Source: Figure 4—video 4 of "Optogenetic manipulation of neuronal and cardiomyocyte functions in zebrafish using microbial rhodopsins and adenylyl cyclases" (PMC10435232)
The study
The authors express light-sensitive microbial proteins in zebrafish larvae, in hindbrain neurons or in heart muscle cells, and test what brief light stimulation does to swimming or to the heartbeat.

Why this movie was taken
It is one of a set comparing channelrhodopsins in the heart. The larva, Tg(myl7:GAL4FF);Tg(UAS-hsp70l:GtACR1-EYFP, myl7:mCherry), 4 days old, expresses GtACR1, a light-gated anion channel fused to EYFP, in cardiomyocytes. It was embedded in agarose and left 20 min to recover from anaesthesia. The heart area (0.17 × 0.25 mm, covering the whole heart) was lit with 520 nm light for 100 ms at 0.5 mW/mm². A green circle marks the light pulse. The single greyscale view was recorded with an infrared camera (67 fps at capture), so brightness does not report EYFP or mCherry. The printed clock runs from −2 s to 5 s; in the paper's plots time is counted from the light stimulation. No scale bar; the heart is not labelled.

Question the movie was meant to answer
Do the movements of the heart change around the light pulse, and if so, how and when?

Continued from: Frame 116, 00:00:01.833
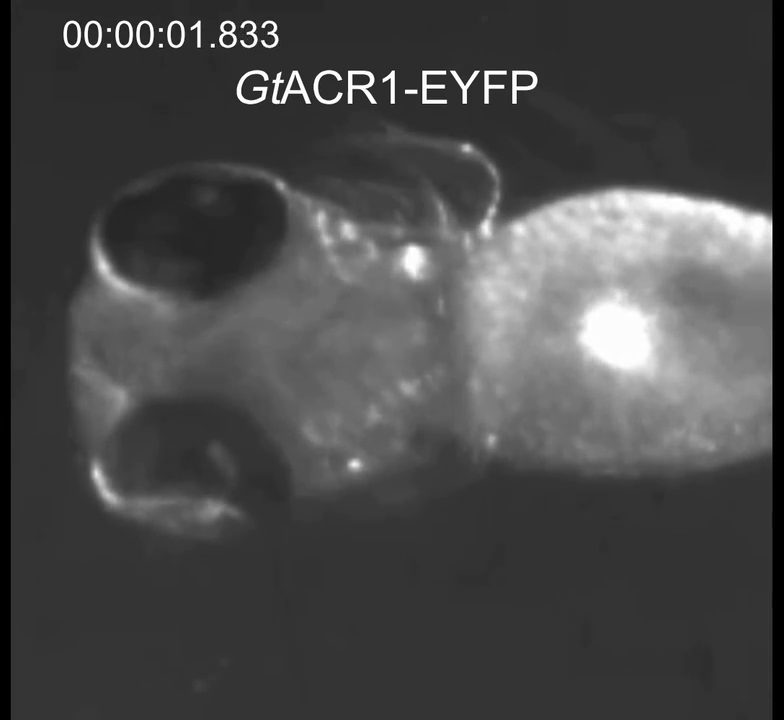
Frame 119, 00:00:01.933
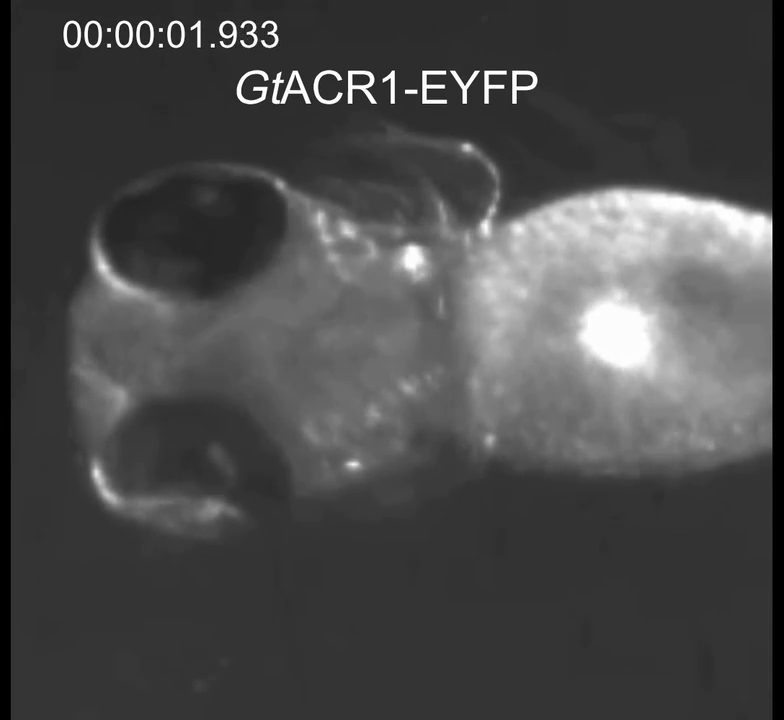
The heart finishes the beat that peaked at about 1.84 s. Its tailward wall pulls back from the yolk between 1.833 and 1.900 s and stays back at 1.933 s, the quick retreat seen after every beat before the light. The eyes, fin and main yolk body hold still.

The return within about 0.07 s shows that the heart muscle completes each movement as fast as before the pulse. Rate and time course of the beat therefore both look normal less than 2 s after the light, although the movement is still larger than in the baseline.

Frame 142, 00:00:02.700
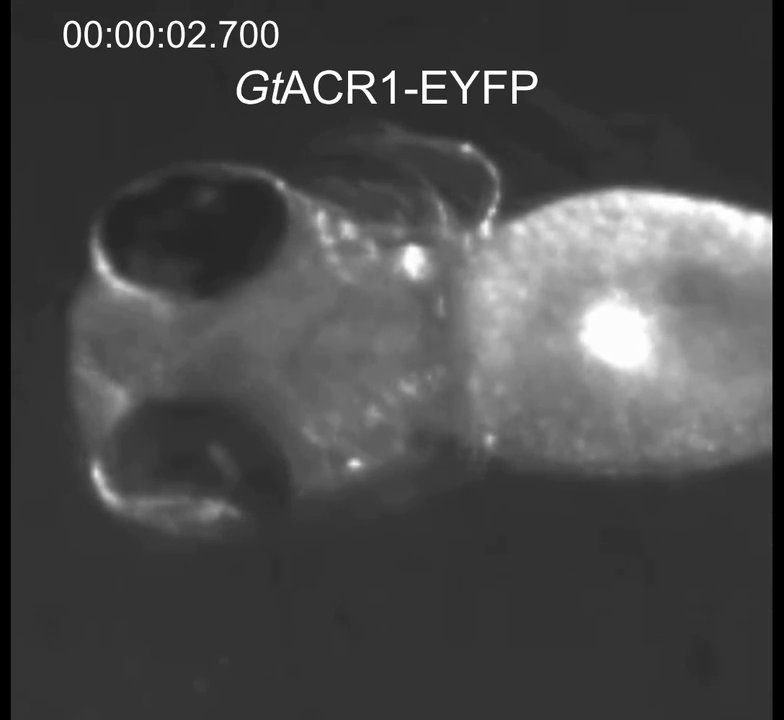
The heart beats three more times, at about 2.11, 2.37 and 2.63 s, and its tailward wall has just pulled back from the last by 2.700 s. The intervals stay at 0.26 s, so the pacemaker keeps the rate it had before the light. The eyes and fin stay still.

The size of the movement changes within this stretch. The first two beats brighten the wall as strongly as those just after the pause, whereas the third is back within the baseline range. The strong beats thus lasted about six cycles, from 1.05 to 2.37 s. That short-lived boost would fit extra filling being pumped away, or extra stored calcium being used up, over several contractions. It could also reflect a temporary change in the heart's position, because wall brightness is not a measure of force.

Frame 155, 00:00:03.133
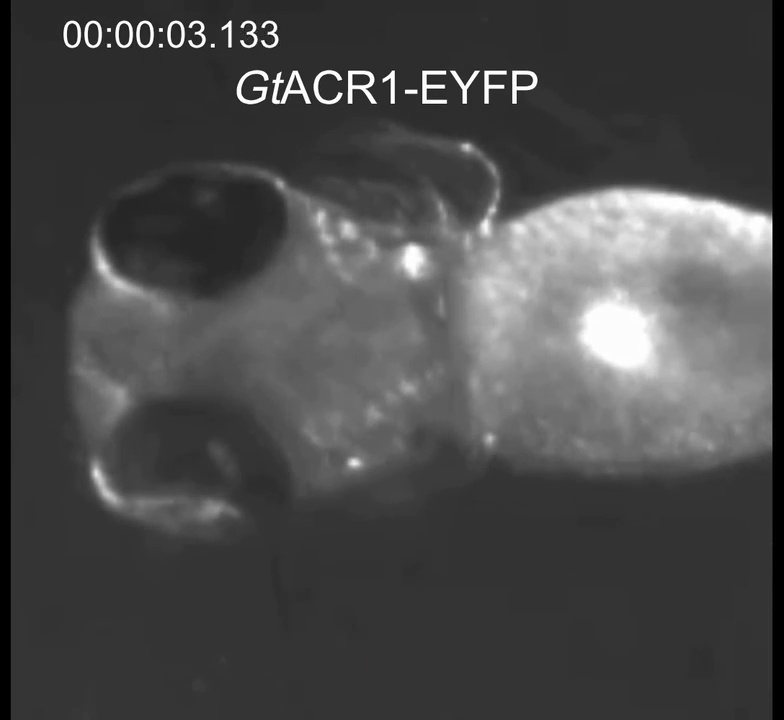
The heart keeps its steady rhythm, with one beat at about 2.89 s and another near its peak at 3.133 s. The interval is again about 0.26 s. Between the two the tailward wall pulls back and creeps toward the yolk in the usual way, and the eyes and fin stay put.

Both beats are within the size range seen before the light, so the movement as well as the rate has returned to baseline. Three seconds after the pulse nothing in the heartbeat distinguishes it from the unlit heart, which argues against lasting injury or a prolonged change in ion balance large enough to alter pacing.

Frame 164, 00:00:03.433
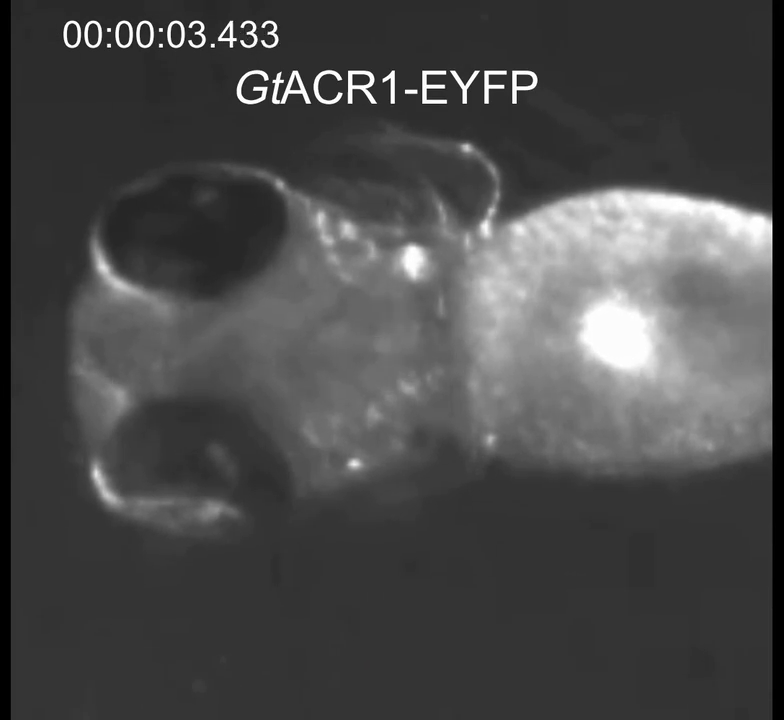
The heart continues at its baseline rate. The beat already near its peak at 3.133 s finishes, the tailward wall pulls back, and a further beat follows at about 3.39 s; by 3.433 s the wall is retreating again. The interval is about 0.24-0.26 s, within the small beat-to-beat variation seen before the light. The eyes, fin and main yolk body stay still.

The system shows no new change here. That steadiness tells us the pacemaker has regained control, each impulse is reaching the contracting muscle, and GtACR1, presumably closed, no longer interferes.

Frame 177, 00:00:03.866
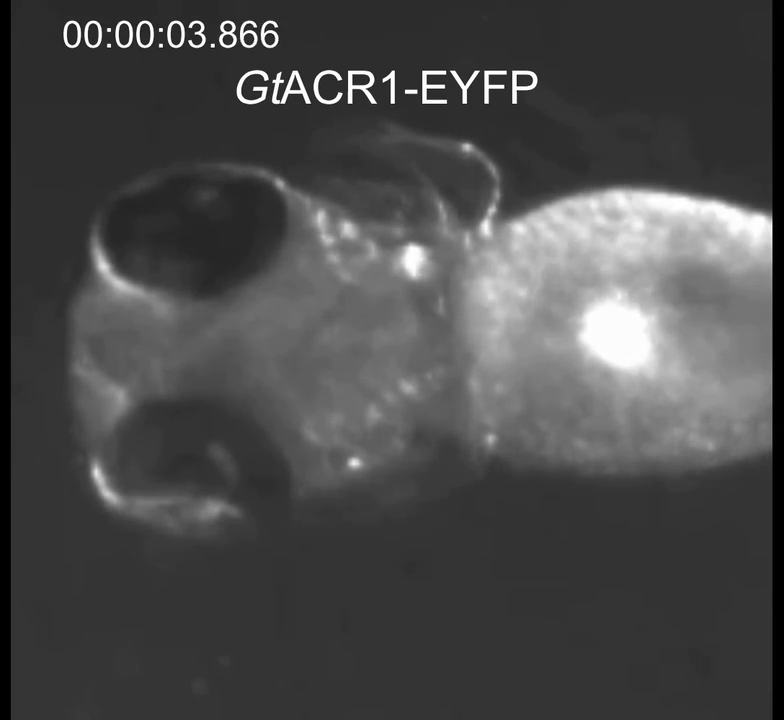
The heart relaxes from its last beat, beats again at about 3.66 s, and is moving into another by 3.866 s. The interval is about 0.26 s, and the wall's brightening is within the range seen before the light. The eyes, fin and yolk body stay put.

Each cycle repeats the same sequence: a quick shift of the tailward wall toward the yolk, a quick retreat, then a slower return. Its regularity fits pacemaker cells depolarising to threshold at an unchanged pace, with no extra, dropped or delayed beats since the restart.

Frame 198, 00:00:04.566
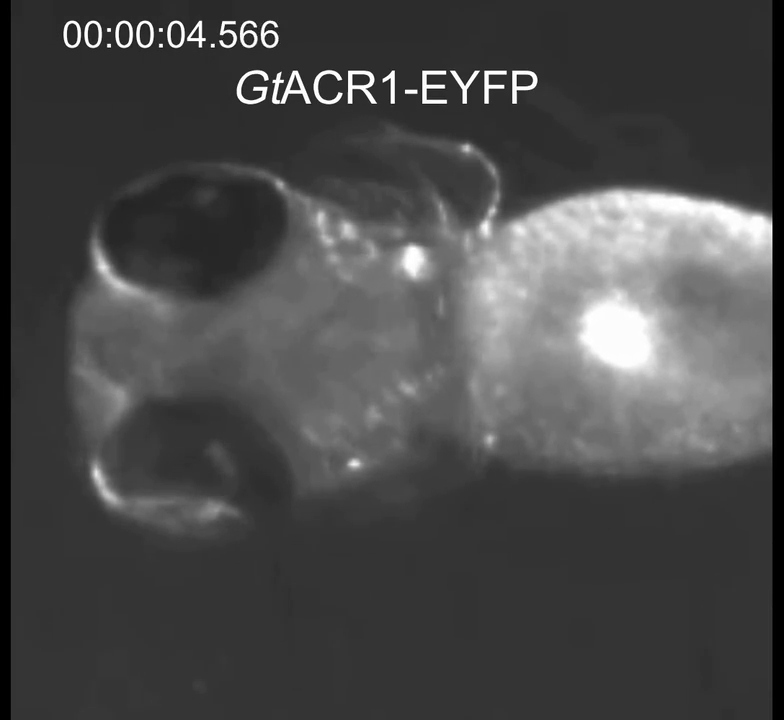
The heart beats three times in this stretch, at about 3.92, 4.17 and 4.43 s, and is between beats at 4.566 s. The intervals are 0.25-0.26 s, so the rate is neither slowing nor quickening and matches that before the light. The tailward wall moves and brightens as in the baseline beats, and the eyes, fin and main yolk body hold still.

The pacemaker and the spread of the impulse through the heart are therefore stable more than 4 s after the pulse. No second pause appears, so the effect of the light was a single interruption rather than a lasting arrhythmia within the recorded time.

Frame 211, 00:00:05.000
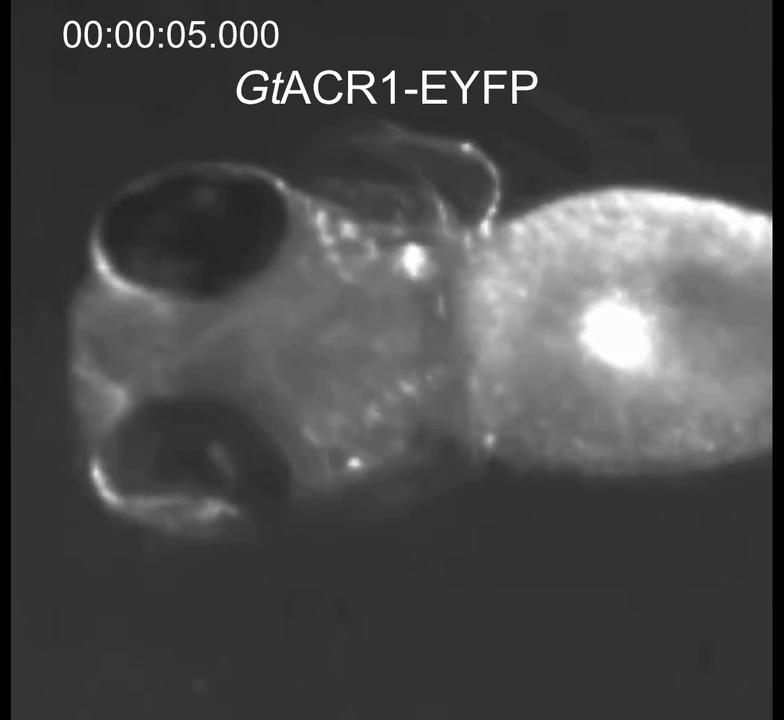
The heart beats twice more, at about 4.70 and 4.96 s, and its tailward wall is pulling back as the movie ends at 5.000 s. The interval is 0.26 s, and the size of the movement is that of the baseline. The eyes and fin stay put.

Since the restart the heart has made 16 beats with a mean interval of 0.26 s, the same as the seven beats before the light, and the first and last intervals after the pause hardly differ. The pulse therefore caused a complete but brief arrest: four beats lost, the first of them due at clock zero, then an immediate return to the old rate with about six larger beats at first. The pause outlasts the light roughly ninefold. Whether chloride hyperpolarised or depolarised the cells remains unknown, because nothing here reports voltage.

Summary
The larval heart is paced by cells at the atrial inflow, whose action potentials cross the atrium and then the ventricle, making each contract. GtACR1 adds a light-gated chloride conductance to the cardiomyocytes, which should hold the membrane near the chloride equilibrium potential and prevent normal firing.

The heart beats on the midline under the throat, just in front of the yolk, where its tailward wall brightens and shifts toward the yolk once per cycle. From −2 s to 0 it made seven beats, 0.26 s apart (3.8 per second). The marker was present from 0 to 100 ms and gone by 133 ms. The beat due at clock zero did not develop, slight motion ended within 0.1 s, and the heart then made no beat until an abrupt restart at about 1.03 s. Sixteen beats followed, again 0.26 s apart, the first six larger than those before the light. The eyes, fin and yolk body kept their positions throughout, so swimming and drift do not explain the movements. Atrium and ventricle could not be told apart.

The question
Yes, the heart's movements change. Rhythmic beating stops at the pulse, within about one frame of clock zero. It stays absent for about 1 s, with four beats missing, and returns in one step at its original rate. The gap between full beats is 1.3 s, against a longest baseline gap of about 0.28 s. There is no slow phase after the restart.

The cause is less certain than the arrest. This movie contains no unlit or GtACR1-negative larva. In the study's bPAC movie the heart region keeps moving through 5 s of 470 nm light, so light on the heart does not by itself stop it at once, but that is another wavelength and protein. In the GtCCR4 movie, with a different channelrhodopsin and 520 nm light, the heart pauses for a shorter time (about 0.6 s between beats, normally 0.3 s). A conductance opened by light is therefore the most likely cause. Two dimensions of grey image cannot show voltage, calcium or which chamber stopped first.

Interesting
1. The pause outlasts the 100 ms pulse about ninefold. In rabbit cardiomyocytes the slow part of GtACR1 closure has a time constant of about 0.17-0.27 s (PMC6304430), so little current should remain at the end. Residual current, altered chloride or slow pacemaker recovery could each prolong it. In that study the channel arrested cells by depolarisation, but short pulses could also trigger beats; no clear extra beat appears here. I am confident of the pause, not of its cause. Voltage imaging with a chloride sensor, and illumination of the atrial inflow or ventricle alone, could separate these.

2. The first six beats after the pause are larger, while the rate is normal at once. Extra filling or extra stored calcium during the rest could strengthen them. I am confident of the larger wall movement, but not that it means more force or more blood ejected. Chamber-volume and calcium imaging across the restart would test this.

3. The gap equals almost exactly five baseline cycles, so the restart falls where a beat would have been. A pacemaker that kept firing while its impulse was blocked would do this, but in one trial it could easily be chance. Repeating the pulse at different points in the beat would show whether the restart follows the old schedule or is reset by the light.

